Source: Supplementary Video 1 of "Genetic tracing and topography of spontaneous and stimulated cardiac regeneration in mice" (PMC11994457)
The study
The authors develop a genetic method to label heart muscle cells that replicate, using a segment of the mouse cyclin B2 (CyB) promoter to drive Cre recombinase, and compare it with thymidine analog labelling.

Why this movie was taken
To follow the activity of the promoter segment in living cells. Human osteosarcoma U-2 OS cells were transfected with low amounts of plasmid encoding d2EGFP, a fast-turnover GFP (green), under the CyB promoter (right column) or the CMV promoter, used as a constitutive control (left column). Cells were held in G0/G1 by serum starvation plus palbociclib and aphidicolin (top row, Block) or freed from the block (bottom row, Release). Nuclei are grey (Hoechst). Acquisition settings differed between CMV and CyB, so green brightness is not comparable across columns. Widefield or confocal mode is not stated; ×20 objective, one image every 15 min. The printed clock starts at 0h; the caption says 8 to 24 h after release, so the clock's zero is unclear. Arrows and asterisks are author annotations. Scale bar 50 µm.

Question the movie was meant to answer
When, and in which cells, does each promoter drive d2EGFP under the two cell cycle conditions?

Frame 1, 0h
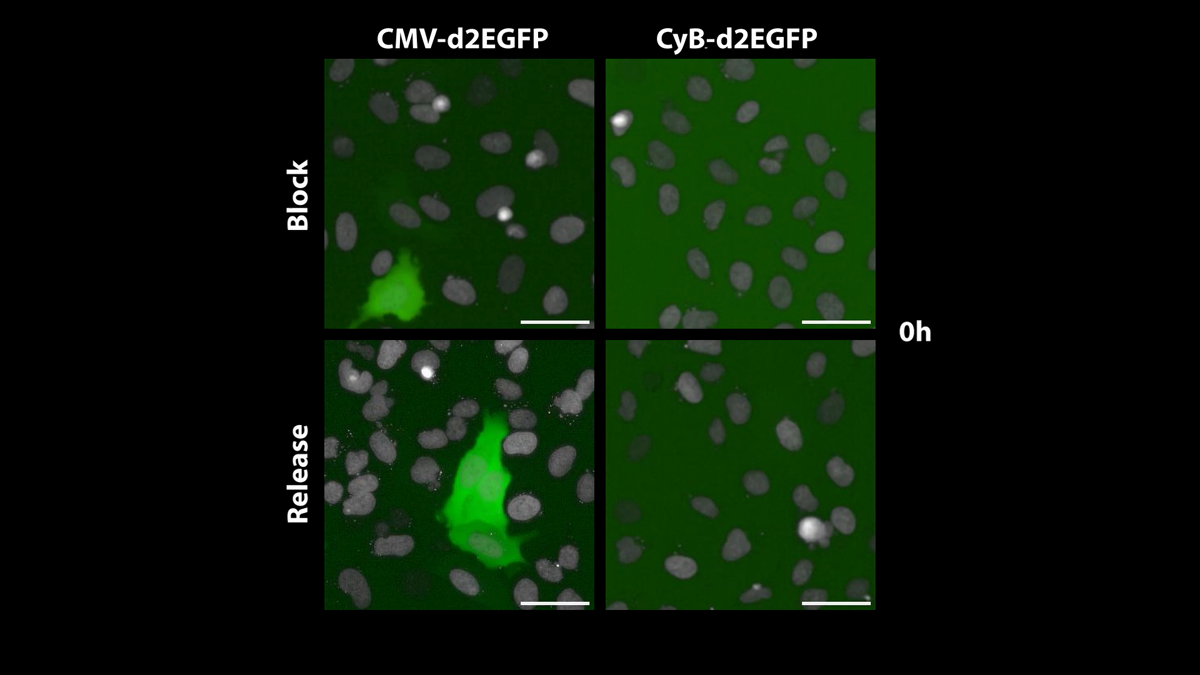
These U-2 OS cells carry a reporter of cell cycle-dependent transcription. In other work, DREAM, together with RB family proteins, holds cyclin B2 and other G2/M genes silent in G0/G1, and B-MYB and FOXM1 then raise their transcription through S and G2 toward mitosis (PMC4705690, PMC6868438). Palbociclib blocks CDK4/6 and so keeps RB repressive, serum withdrawal removes growth signals, and aphidicolin inhibits the replicative DNA polymerases, stopping any cell that slips into S phase. The experiment asks whether the CyB segment waits for cell cycle re-entry while CMV fires regardless. Because d2EGFP carries a degradation signal, its level tracks promoter activity over the past few hours: its half-life is nominally about two hours, and was measured at 3.4 hours in T cells (PMC9731428).

At this point CMV is active in both conditions: one spread blocked cell and a cluster containing three nuclei in the released culture already hold d2EGFP throughout the cell. A second blocked cell, beside the bright one, holds only a faint haze, so CMV output differs widely between cells. Two of the released nuclei share one bright outline, either a binucleate cell or closely apposed cells. No CyB cell rises above the diffuse background, blocked or released. That fits a silent promoter, but low-dose transfection leaves most cells without plasmid, so dark cells alone cannot prove repression. Nearly all nuclei are smooth, interphase ovals without clear mitotic figures; the few compact, intensely Hoechst-stained bodies are probably dying cells.

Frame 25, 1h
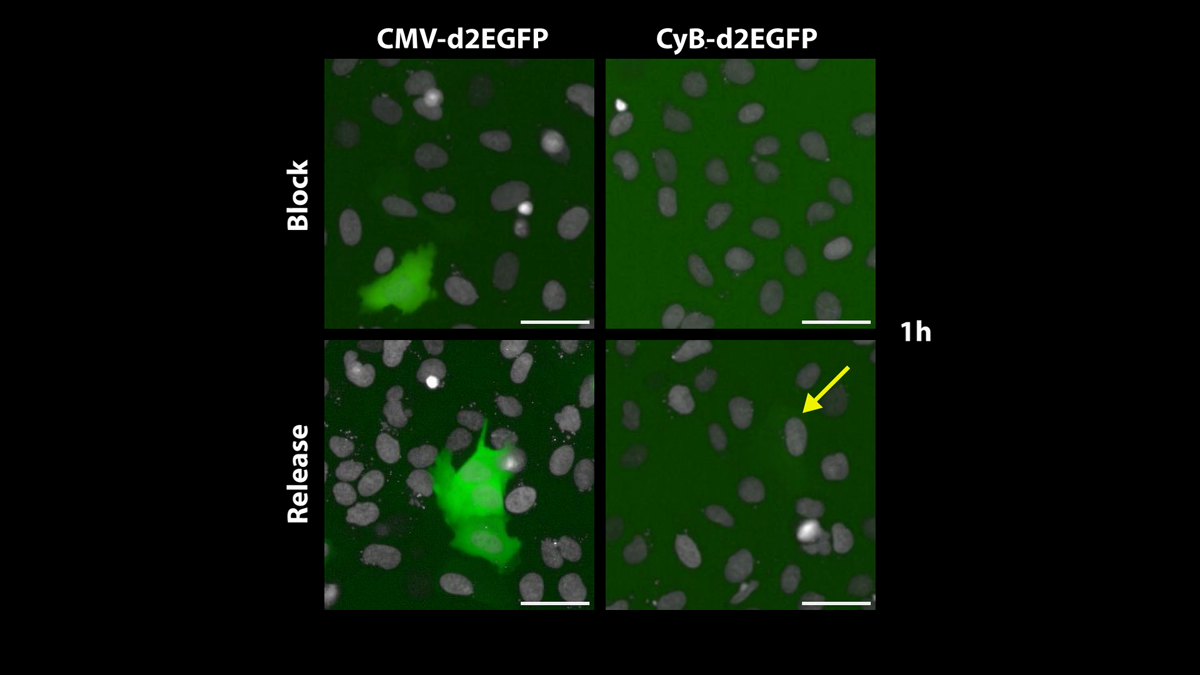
The released CyB culture may now hold its first weakly active cell: the nucleus marked by the authors' arrow sits in, at most, a faint d2EGFP haze, barely above background. If real, this is what early promoter derepression would look like, but later accumulation must confirm it. The nucleus remains a smooth interphase oval, and blocked CyB cells stay dark.

CMV-positive cells keep their d2EGFP in both conditions while crawling. The blocked cell draws in its tail, and the released cluster narrows its tip to a thin, probably retracting process while spreading sideways. Movement therefore continues despite the block. One hour is too short to separate new synthesis from residual protein.

Beside that cluster, an unlabelled cell's oval nucleus condenses within a single 15-minute step into a small, lobed, intensely stained mass, then blurs as it probably rounds up out of focus. Mitotic entry is the likelier reading, because condensation followed by rounding is how a flat cell starts to divide; apoptosis remains possible, since no metaphase plate or separating chromosomes are visible.

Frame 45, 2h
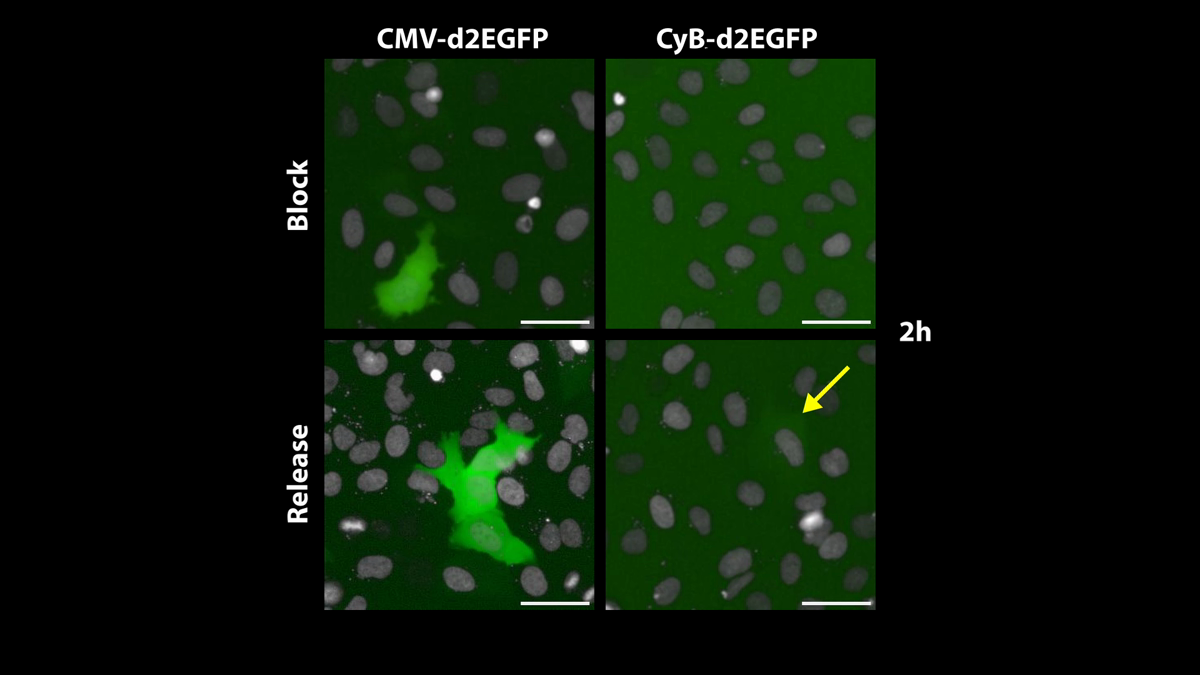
The released culture is now reaching mitosis, the first firm sign that cells have completed S and G2 after the block. In the CMV field, one untransfected cell turns a smooth oval nucleus into a dense, narrow bar of chromatin, a probable metaphase plate. A second nucleus near the field's lower edge also condenses into a compact, elongated body, perhaps another mitosis. Beside the CMV cluster, the condensed, blurred chromatin now parts into two bodies, so that rounded cell is probably in anaphase. In other work, cyclin B-CDK1 activation drives condensation and spindle assembly. No comparable figure appears in the blocked cells.

The CyB promoter segment is now active in the arrowed cell. Its d2EGFP builds over this hour into a haze that follows the spread cell body and stands clearly above the surroundings of every other nucleus in the field, while its own nucleus stays in interphase. Accumulation before any chromatin condensation fits transcription in late S or G2, although the phase is not marked. Blocked CyB cells stay dark.

CMV-positive cells remain bright and motile in both conditions: the released cluster pushes out forked protrusions, and the blocked cell draws into a narrower shape.

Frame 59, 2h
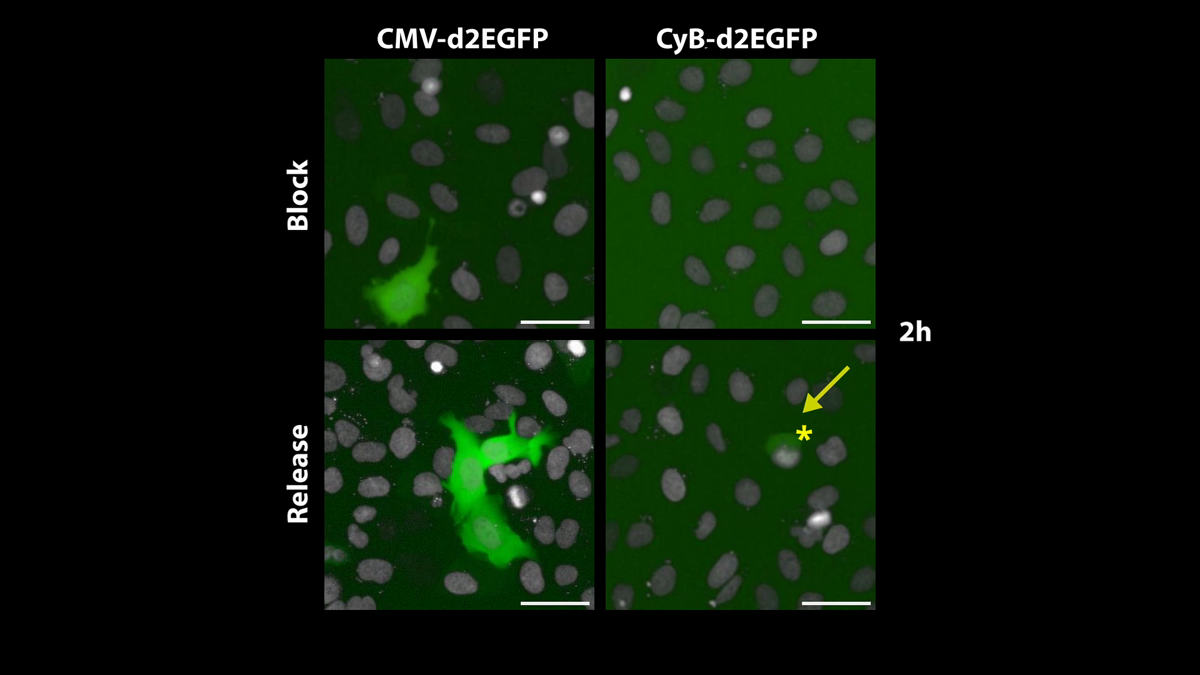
The released cells are now passing through mitosis one after another, and the CyB reporter cell appears to be joining them. Beneath the authors' arrow, its oval nucleus gives way to a compact, brighter and blurred chromatin mass, while its d2EGFP gathers into a small, distinct patch, as expected when a flat cell rounds up to divide. The reporter was therefore made before mitosis. Its haze had already grown stronger in the last interphase images, and the sudden brightening that follows need not mean a burst of transcription: rounding packs the same protein into a thicker cell, and transcription generally falls in mitosis.

In the CMV field, the metaphase plate separates into two chromatin masses that decondense into daughter nuclei. The two bodies beside the cluster likewise resolve into two small, lobed, decondensing nuclei, completing that mitosis. A neighbouring nucleus has just formed a plate. The CMV-bright cells remain in interphase, so their reporter does not require mitotic entry. Blocked cells show no divisions and no CyB signal.

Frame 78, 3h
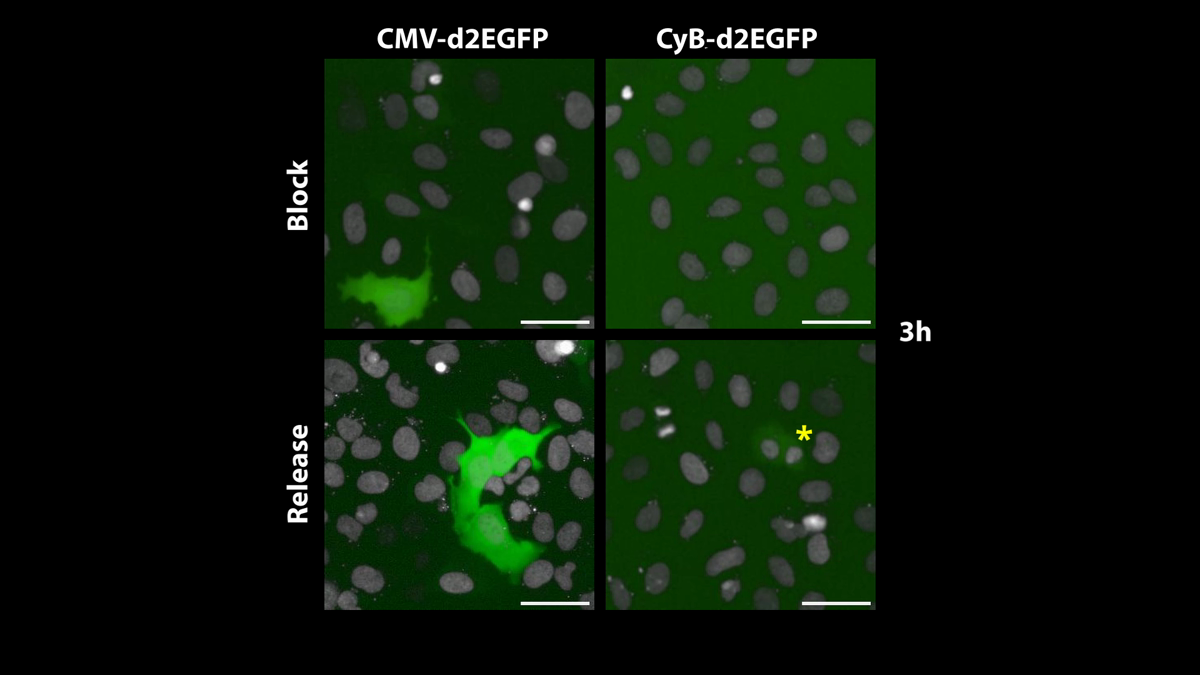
The CyB reporter cell completes mitosis, confirming that its d2EGFP appeared before division. Beside the asterisk, its chromatin aligns as a metaphase plate, splits in anaphase and decondenses into two daughter nuclei within about an hour. In other work, this exit follows APC/C-driven destruction of cyclin B and securin. The d2EGFP stays with the dividing cell, then becomes a faint, wider haze around both daughters. Respreading and sharing between two cells could explain much of this dimming, and ongoing degradation would add to it; promoter shutoff is expected but not yet proven.

Another cell in that field condenses from an interphase nucleus and reaches anaphase without visible d2EGFP, most likely because it lacks plasmid, so mitosis alone does not create the signal. In the CMV field, the neighbouring plate also separates into two decondensing nuclei, while the CMV-bright cells remain in interphase. Blocked cells still show no mitosis or CyB signal, although the CMV-positive one keeps its reporter and extends a new protrusion.

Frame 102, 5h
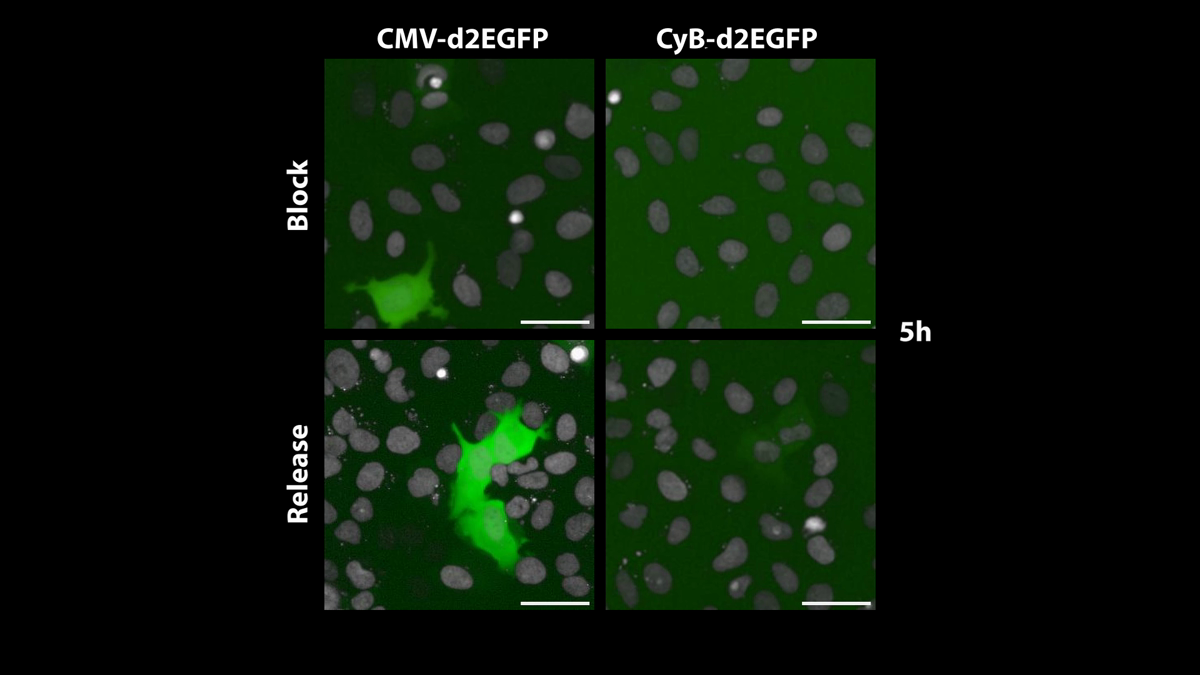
The CyB reporter cell has become two G1 daughters, and its d2EGFP is spreading out with them, not yet disappearing. Both daughter nuclei have decondensed into interphase, and the signal around them thins from a compact haze into a wide, barely visible film as they respread. Taken over the whole area of the pair, however, the reporter is about as strong as it was in the mother before she rounded up. Nearly two hours after anaphase, close to the nominal half-life, protein without replacement should have fallen noticeably. Continued translation of mRNA made before division, some promoter activity carried into early G1, or slower degradation than expected could each hold it up. In other work, DREAM re-establishes repression in G1; that shutoff does not yet show here.

The neighbour caught in anaphase finishes as two decondensing daughters, still without d2EGFP, as expected of a cell lacking plasmid.

The CMV cluster stays bright and in interphase. It briefly narrows to a thin neck above its lowest nucleus, suggesting that this nucleus belongs to a separate cell. Persistence well beyond one half-life points to continued CMV-driven synthesis. In the blocked culture the bright CMV cell keeps its reporter and pulls in its body, whereas the faint haze of the second CMV cell has sunk to background, so CMV output is not constant in every arrested cell. Blocked CyB cells remain dark and undivided.

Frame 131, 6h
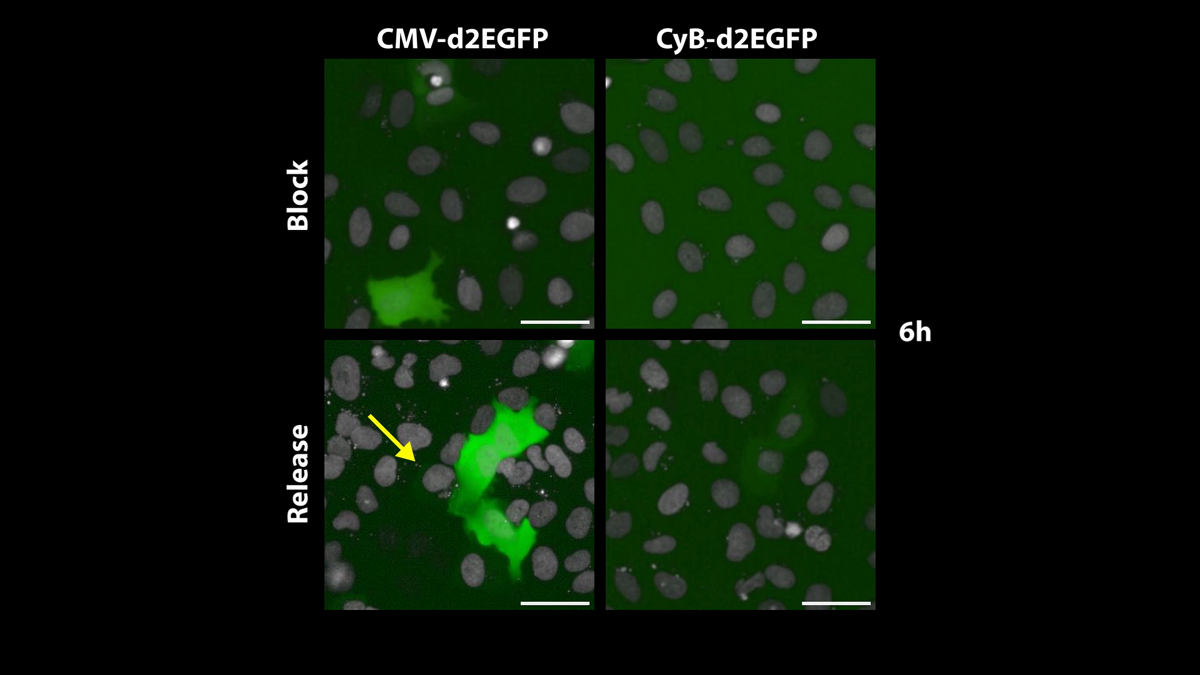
The CMV promoter appears to be switching on in further cells under both conditions, without a preceding division. In the blocked culture, d2EGFP builds from a trace to a clear haze around an interphase nucleus beside the bright, probably dying body. In the released culture, the authors' arrow marks another undivided interphase nucleus, where any reporter is still barely above background, and a cell cut off by the field's corner now shows strong d2EGFP. New accumulation in a blocked cell fits transcription that needs no cell cycle re-entry.

The CMV-bright cells stay in interphase. The upper pair withdraws its long process, and a dim boundary now separates it from the lower cell, strengthening the two-unit reading.

Release keeps driving division: near the CMV field's corner, an unlabelled nucleus condenses into a bright, lobed mass, probably mitotic entry, though apoptosis remains possible.

The CyB daughters move apart and spread, and each now has its own haze. Together they still hold about as much d2EGFP as the mother did before mitosis, about three hours after anaphase. With a half-life of two to three and a half hours, that steadiness implies that synthesis has continued into early G1, from a promoter not yet silent or from surviving mRNA, unless the reporter is unusually stable here. Blocked CyB cells remain dark and undivided.

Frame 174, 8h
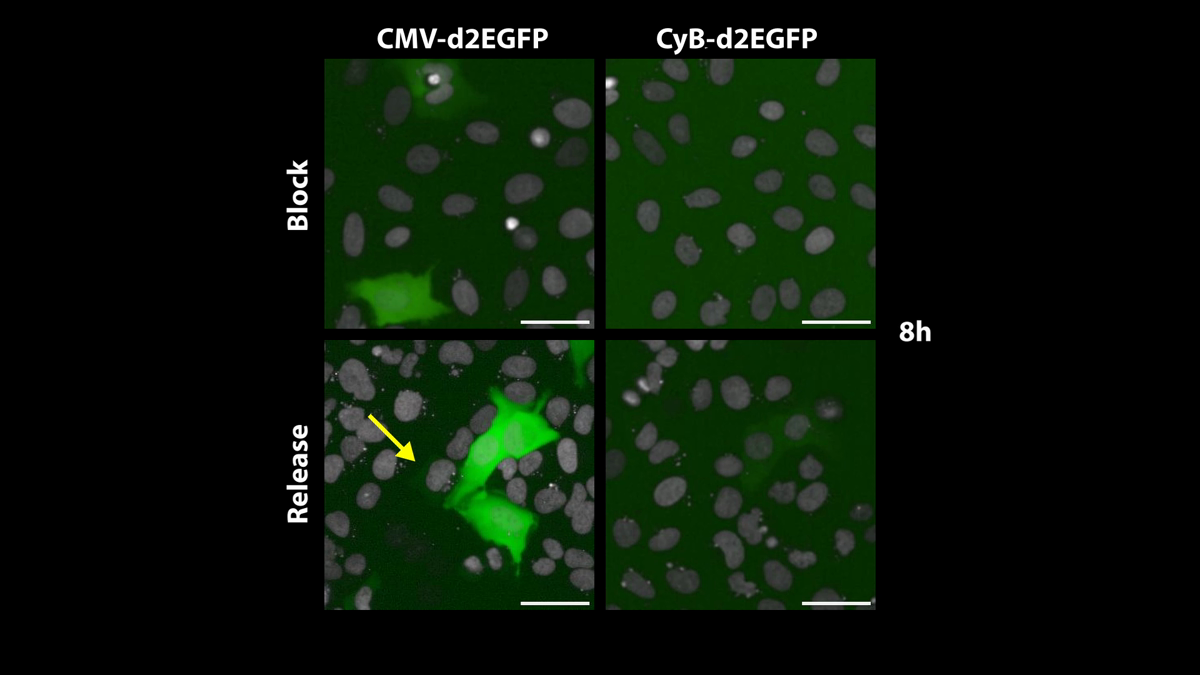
The released cells keep passing through mitosis in a loosely synchronised wave, while the CMV reporter accumulates independently of division. Below and beside the lower CMV-bright cell, two unlabelled interphase nuclei condense and give paired small daughter nuclei within about an hour. In the CyB field, several cells also divide, and one near the upper edge now shows separating chromatin masses. None gains visible d2EGFP, again consistent with lacking plasmid.

The CyB daughters hold their haze for most of this period and only begin to dim toward its end, about five hours after anaphase. No second burst appears. Such a delayed decline fits a promoter, or its leftover mRNA, that stays productive into early G1 and then runs out; it does not fit an abrupt stop at mitotic exit followed by two-hour decay.

CMV output in the block now moves in opposite directions. The partly labelled cell brightens further without dividing, whereas the long-bright cell starts to dim slightly, so the change is not simply bleaching of the whole field. The arrowed released cell shows only a slightly clearer haze around an interphase nucleus. The lower CMV-bright cell pulls away from the upper pair, leaving a dark gap, then touches it again, confirming a separate cell. Blocked CyB cells remain dark and undivided.

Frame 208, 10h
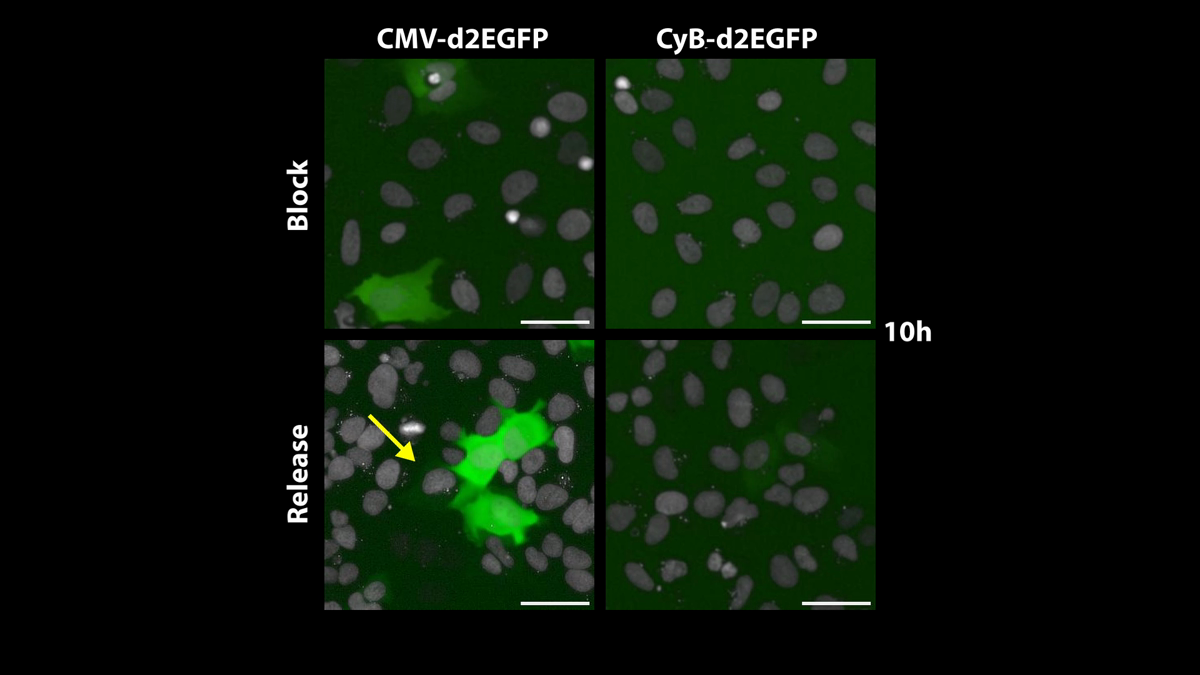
The released cells are still dividing, and the CyB daughters now lose most of their d2EGFP. Both daughter nuclei remain in interphase while the haze between and around them sinks almost to background, leaving faint patches between the crowded nuclei. They are about seven hours past anaphase, and most of the loss has come in the last two. This late decay fits a promoter that is silent by mid-G1, with synthesis ending hours after mitosis; repression itself is inferred, and new neighbours crowding the area make the last traces harder to see.

Against the upper CMV-bright pair, an unlabelled nucleus condenses, aligns, separates in anaphase and leaves two small decondensed nuclei, all within about an hour and a half. The large round nucleus nearby, probably in G2 beforehand, then forms a metaphase plate. Another cell divides in the CyB field without visible reporter.

The CMV-bright released cells keep their signal in interphase as the upper pair withdraws its long process. The arrowed cell's haze widens slightly, still without division. Blocked cells show no mitosis: the long-bright CMV cell continues to dim, the more recently active one brightens, and CyB stays dark.

